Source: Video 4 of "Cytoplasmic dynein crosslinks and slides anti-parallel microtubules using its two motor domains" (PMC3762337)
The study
The authors use purified dyneins and microtubules in flow chambers, and also human cells, to ask how dynein acts on microtubule networks and which parts of the motor are involved.

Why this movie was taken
It is an in vitro assay on single microtubule pairs, with no cells. Biotinylated microtubules (green) are fixed to a streptavidin-coated coverslip. GST-Dyn1 331kDa, a yeast dynein with motor domains but no tail, dimerised by GST, was bound to them without ATP. Red microtubules, not fixed to the glass, were then added, unbound ones washed out, and buffer with 2 mM ATP introduced. Both colours are fluorescent tubulin; dynein itself is not shown. Single panel, TIRF microscopy, 306 s in total, 62 frames (about 5 s apart, calculated). Scale not given.

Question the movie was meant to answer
What, if anything, does a red microtubule do relative to the fixed green one when ATP is present?

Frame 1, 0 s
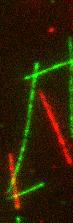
The system is a minimal motor-filament assay: stabilised or static-looking microtubules, yeast dynein, and ATP as fuel. Each dynein motor domain has an ATPase ring and a stalk ending in a microtubule-binding site. From other work, this GST-dimerised pair walks toward microtubule minus ends. Without ATP, the heads grip the lattice tightly; ATP binding releases them so they can step. Because the construct lacks the tail, which normally carries cargo, any bridge it makes between two microtubules probably has one head on each, unless motors aggregate. The experiment asks whether such bridges can move one microtubule along another. The expected outcome should depend on relative polarity, which is not marked here.

At this first frame, biotin-streptavidin holds several anchored microtubules on the glass. A short free microtubule crosses the lower part of the longest anchored one at a shallow angle and also meets a short anchored one, so their overlapping signals mark where dynein could be bridging them. Its survival through the wash fits such a tether, though dynein itself is unseen. A longer free microtubule lies mostly clear of the anchored filaments, perhaps stuck nonspecifically to the glass. A single frame cannot show whether sliding has begun.

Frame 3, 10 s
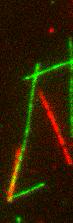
Dynein is already sliding the free microtubule while the lattices still cross, and then brings them side by side. During the first 5 s the filament keeps its angle, but both ends and its midpoint shift along its own axis by about 5% of its length, toward the far part of the long anchored microtubule. Nothing fixed to the glass moves, so this is not stage drift, and a few bridges at the crossings appear to be enough to drive it.

In the next 5 s it also pivots by about 20 degrees. Its trailing end leaves the short anchored filament, which it had crossed near one end, and moves to the end of the long one, while its leading end swings in beside the long lattice. The midpoint advances by another 5% or so. The two now lie nearly parallel, so dynein can bridge them along most of their length instead of at one point.

The crossing probably acted as a hinge. With ATP, heads gripping the short filament could let go, and thermal swinging or motor pulling would bring the lattices together for more dyneins to capture, zippering them. The pivot alone does not prove motor force; the axial advance that accompanies it is better evidence.

The longer free microtubule stays put, which fits its sticking to the glass.

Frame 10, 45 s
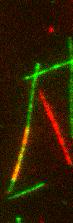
Dynein is now sliding the free microtubule along the anchored one. Both ends of the short filament advance together toward the crossing with the other anchored microtubule, by roughly 40% of its length in 35 s. Its length is unchanged, so this is transport, not growth at one end.

Alignment finishes by 15 s, and sliding then continues fairly steadily without reversing, which argues against diffusion. At 10 s the trailing tip slightly overhung the anchored filament's end. Passive crosslinkers could have drawn it in to gain overlap, but from about 30 s bare lattice opens behind it while it keeps advancing. That extra travel adds no overlap, so ATP-driven stepping is the better explanation.

Probably the two heads of many dimers step on opposite microtubules. If these are antiparallel, both heads' minus-end-directed steps add up; in a parallel pair they would largely cancel. Polarity is unmarked, so this remains inference. The longer free microtubule, away from anchored lattice, stays still.

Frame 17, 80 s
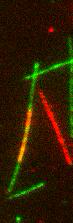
Dynein keeps driving the free microtubule along the anchored one at a nearly steady pace. Both ends advance together by about a third of the filament's length in 35 s, close to the earlier rate, with no reversal and no change in length.

The free microtubule lies on anchored lattice along its whole length throughout, so its overlap stays constant. That strengthens the case against passive crosslinking, which would have no overlap left to gain. The steady pace probably reflects stepping by many bridging dyneins, with motors already on the lattice ahead replacing those left behind.

The free filament also follows the anchored lattice's gentle bend, which fits bridges spread along its length. The other free microtubule stays still, giving no sign of motors on the glass driving movement.

If the pair is antiparallel, minus-end-directed stepping would place the anchored microtubule's minus end toward the crossing, with the free one moving plus end first. The leading tip has not yet reached that crossing.

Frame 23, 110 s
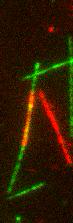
Dynein is still driving the free microtubule along its anchored partner at nearly the same pace. Both ends advance in small, similar increments, adding about a third of the filament's length in 30 s, without a reversal or clear pause.

A brighter patch in the anchored lattice acts as a landmark. It lay just ahead of the leading tip at 80 s, and the free filament has since slid over it while the patch stayed put. The anchored microtubule therefore serves as a fixed track and takes up the reaction force through its attachment to the glass.

The steady pace over fresh lattice suggests that dynein is spread fairly evenly along the track. Speed is probably set by the motors' stepping cycle rather than by how many bridges happen to form, though motor number is unseen.

The leading tip is now beside the end of the stationary free microtubule, yet it neither veers toward it nor slows, and it remains short of the crossing.

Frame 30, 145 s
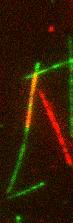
Dynein has now carried the free microtubule to the crossing with the second anchored microtubule, where its leading tip arrives at about 145 s. Both ends advance by about a third of the filament's length in 35 s, much as before, with no pause, reversal or length change. Since aligning, it has travelled more than its own length, leaving a long stretch of bare track behind. Passive overlap-seeking cannot account for that.

The tip slid past the end of the stationary free microtubule without being captured. This fits dynein having been loaded onto the anchored filaments, leaving few bridges available between two free ones, although the gap may simply be too wide.

At the crossing, motors on the second anchored lattice could also grip the tip, perhaps steering or slowing it, but it has not yet bent or slowed. Only a short stub of track lies beyond, so continued sliding would soon reduce the overlap. That would test whether dynein can push the filament past its track's end.

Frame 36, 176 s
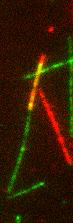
Dynein is now pushing the free microtubule off the end of its track. The leading tip passes the crossing by about 150 s, reaches the end of the anchored stub at about 161 s, and by 176 s roughly a sixth of the filament projects beyond it. The trailing end advances by about a third of the filament's length in 31 s, matching the earlier pace, so the filament is still being transported at constant length.

This is the test anticipated earlier: overlap now shrinks while sliding continues. Passive crosslinkers would favour keeping overlap, so ATP-driven stepping must be working against any such resistance. The undiminished speed, with slightly fewer possible bridges, also fits stepping rate rather than motor number setting the pace.

The second anchored microtubule neither stops nor captures the filament, probably because one crossing point offers few bridges compared with the long aligned overlap. From about 161 s, however, the track's last stretch leans sideways along that second microtubule, by a few degrees, and the free filament leans with it. The end of the track is therefore held only loosely, probably by few biotin-streptavidin links, while the bridges keep the pair together. Thermal motion, the stiff filament straightening the track's bend, or motors at the crossing could each have turned it. The projecting tip stays straight, consistent with microtubule stiffness, while motors farther back presumably supply the push.

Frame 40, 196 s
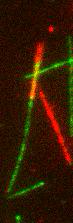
Dynein keeps pushing the free microtubule off the end of its track at an unchanged pace. Both ends advance by about a fifth of the filament's length in 20 s, and the projecting part doubles from roughly a sixth to a third. The motors that remain bridged along the rest still suffice to drive it, which further supports speed being set by stepping rather than by motor number.

The pair also swings back. Between about 181 and 191 s the end of the track and the overlapping filament return together along the second anchored microtubule, which itself stays put, to where the track lay before it leaned. A reversible swing fits a loosely anchored terminal stretch moved by thermal motion or by fluctuating motor force, with the stiff free filament moving along as part of the same bundle. The projecting tip looks broader at some moments, consistent with an unsupported end wobbling in solution.

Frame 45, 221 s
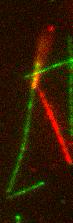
Dynein has now pushed about half of the free microtubule past the end of its track, and the unsupported half begins to swing. The trailing end still advances in small steps without reversing, by just under a fifth of the filament's length in 25 s, roughly a quarter slower than before. The slowing begins at about 200 s, when a little over 60% of the filament is still bridged and the projecting part is still straight. A shrinking set of bridges may therefore be giving weaker drive, so speed is not wholly independent of overlap; extra resistance somewhere along the pair is another possibility.

Until 211 s the projecting part stays straight and fairly sharp. By 216 s it spreads into a dim fan, while the bridged rear and the neighbouring free microtubule remain crisp, so this is not lost focus. Thermal motion is probably swinging the tip sideways within each exposure and also out of the thin TIRF-illuminated layer, which would explain its dimming.

The track's own tip blurs too, supporting a weakly anchored terminal stretch. The remaining overlap holds the filament's rear in line, probably through bridges near or behind the crossing. The filament has not detached.

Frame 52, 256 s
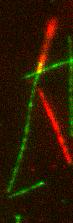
Dynein keeps feeding the free microtubule off its track. The trailing end advances by just over a quarter of the filament's length in 35 s, still a little slower than during full overlap, and reaches the crossing. Overlap has fallen from about half to about a fifth without any further lasting loss of speed, so a few motors on the track's terminal stub, possibly helped by those on the crossing microtubule, still suffice to drive it.

The longer unsupported part swings through a broad, dim fan until 251 s. The bright spot it now reaches was there, in the same place, from the start of the movie, long before the filament arrived, so it is a separate labelled particle on the glass and not the filament's tip. The fan extends past it, as expected for a filament of unchanged length.

By 256 s the projecting filament is brighter, straighter and over that particle, with its tip beyond. It has probably come down close to the glass, perhaps caught there for the moment. The track's end leans the same way, so bridges still couple the pair.

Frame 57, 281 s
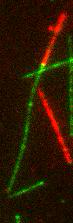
Dynein still holds the free microtubule, but only by its rear tip at the track's end, and sliding is running down. The trailing end passes the crossing and advances by roughly a seventh of the filament's length in 25 s. It moves at nearly the previous pace until about 266 s, then less in each 5 s interval, and has almost stopped by 281 s. Only about a twentieth of the filament is now bridged. With perhaps a few motors left, they may pause at the lattice end, or swinging of the long free part may hinder stepping.

The small attachment acts as a flexible hinge. The projecting filament is fairly sharp until 266 s, spreads from its tip backward into a dim fan at 271 to 276 s, and is straight and sharp again at 281 s, leaning farther from the track's former axis. Its settling at 256 s was therefore temporary. The track's end has leaned over with it along the crossing microtubule and has not swung back this time, so the remaining bridges still transmit sideways force or hold the pair together. The filament now lies beside the particle on the glass rather than over it. Detachment has not occurred.

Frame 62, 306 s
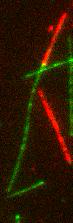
Dynein-driven sliding has stopped: the free microtubule remains held by its rear tip at the end of its track, with no measurable advance of either end over 25 s and no detachment. Its pace had been falling since about 266 s, while the free part was still swinging, so running out of track probably began the slowdown; a few dyneins at the lattice end may still grip without productive stepping.

The complete stop, however, coincides with the projecting filament becoming straight and still at about 281 s, and it keeps one angle from then on, with no return of the dim fan. A hinge at one tip would not prevent swinging, so its far part has probably stuck to the glass, which would resist further sliding too. The two causes cannot be separated here. The filament's dimmer middle does not show that it is raised between two attachments, because the same stretch was dimmer while it lay on the track and is probably just less densely labelled. The separate particle remains beside it.

Overall, ATP allowed sustained one-way sliding until the overlap was almost exhausted. An antiparallel arrangement remains likely but untested, because polarity is unmarked.

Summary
Dynein dimers can bridge two microtubules with one motor domain on each, so that ATP-driven stepping becomes sliding. The biotin-anchored microtubule is the track. At 0 s a short free microtubule crosses it at a shallow angle, and it already moves along its own axis while still crossed; by 10–15 s it has zippered alongside. Dynein then slides it one way at constant length, covering about a third of its length every 30–35 s, without reversal. It reaches the crossing with a second anchored microtubule at about 145 s and the track's end at about 161 s, then is pushed beyond. Between 161 and 191 s the loosely held end of the track swings aside and back with it. From about 200 s sliding is roughly a fifth to a quarter slower. By 221 s about half projects and swings, probably thermally, as a dim fan. After about 266 s sliding runs down and has stopped by about 281 s, when the projecting part also becomes straight and still; the rear tip stays at the track's end through 306 s. The bright spot near the projecting tip was already present at 0 s, so it is a separate particle. A second free microtubule, away from this track, never moves.

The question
With ATP, the free microtubule slides directionally along the fixed one, first from a crossing and then in full alignment, until overlap is almost exhausted, and remains attached at its end. The movie answers this clearly for one pair. Frames at 0–15 s show axial movement during alignment; 45–145 s show sliding at full overlap; 161–256 s show sliding as overlap shrinks, which passive crosslinkers would oppose; 266–306 s show the slowdown and stop. It only partly answers why: dynein is unseen, polarity is unmarked, and no ATP-free or motor-free control appears here. Antiparallel sliding by bridging dimers is therefore inference. The exact motor depends on the caption being right; the caption of the companion rat-dynein movie describes a pause before the track's end, whereas this filament runs past it, which fits this being the yeast motor.

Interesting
1. Sliding pace is the same at a crossing, at full overlap and until overlap falls to about 60%. It then drops by only about a fifth to a quarter while overlap shrinks to about a fifth, and runs down to zero at the very end. Stepping rate may set most of the speed, with motor number mattering modestly until few bridges remain. Moderately sure, from one pair. Test: plot speed against overlap for many pairs while titrating labelled dynein.

2. The rear tip stays held at the track's end instead of detaching. Dynein may accumulate or grip there, which could preserve end-to-end links between microtubules. Attachment is clear; the cause is uncertain, because the final stop coincides with the projecting part probably sticking to the glass. Test: image labelled dynein on polarity-marked microtubules over better-passivated glass, then wash in fresh ATP.

3. The track's terminal stretch swings with its partner, reversibly at 161–191 s and lastingly after 256 s, so bridges may transmit bending as well as sliding forces. The co-movement is clear, but motor force versus thermal motion is unresolved. Test: track the end's angle in ATP versus no ATP, with varied biotin density.

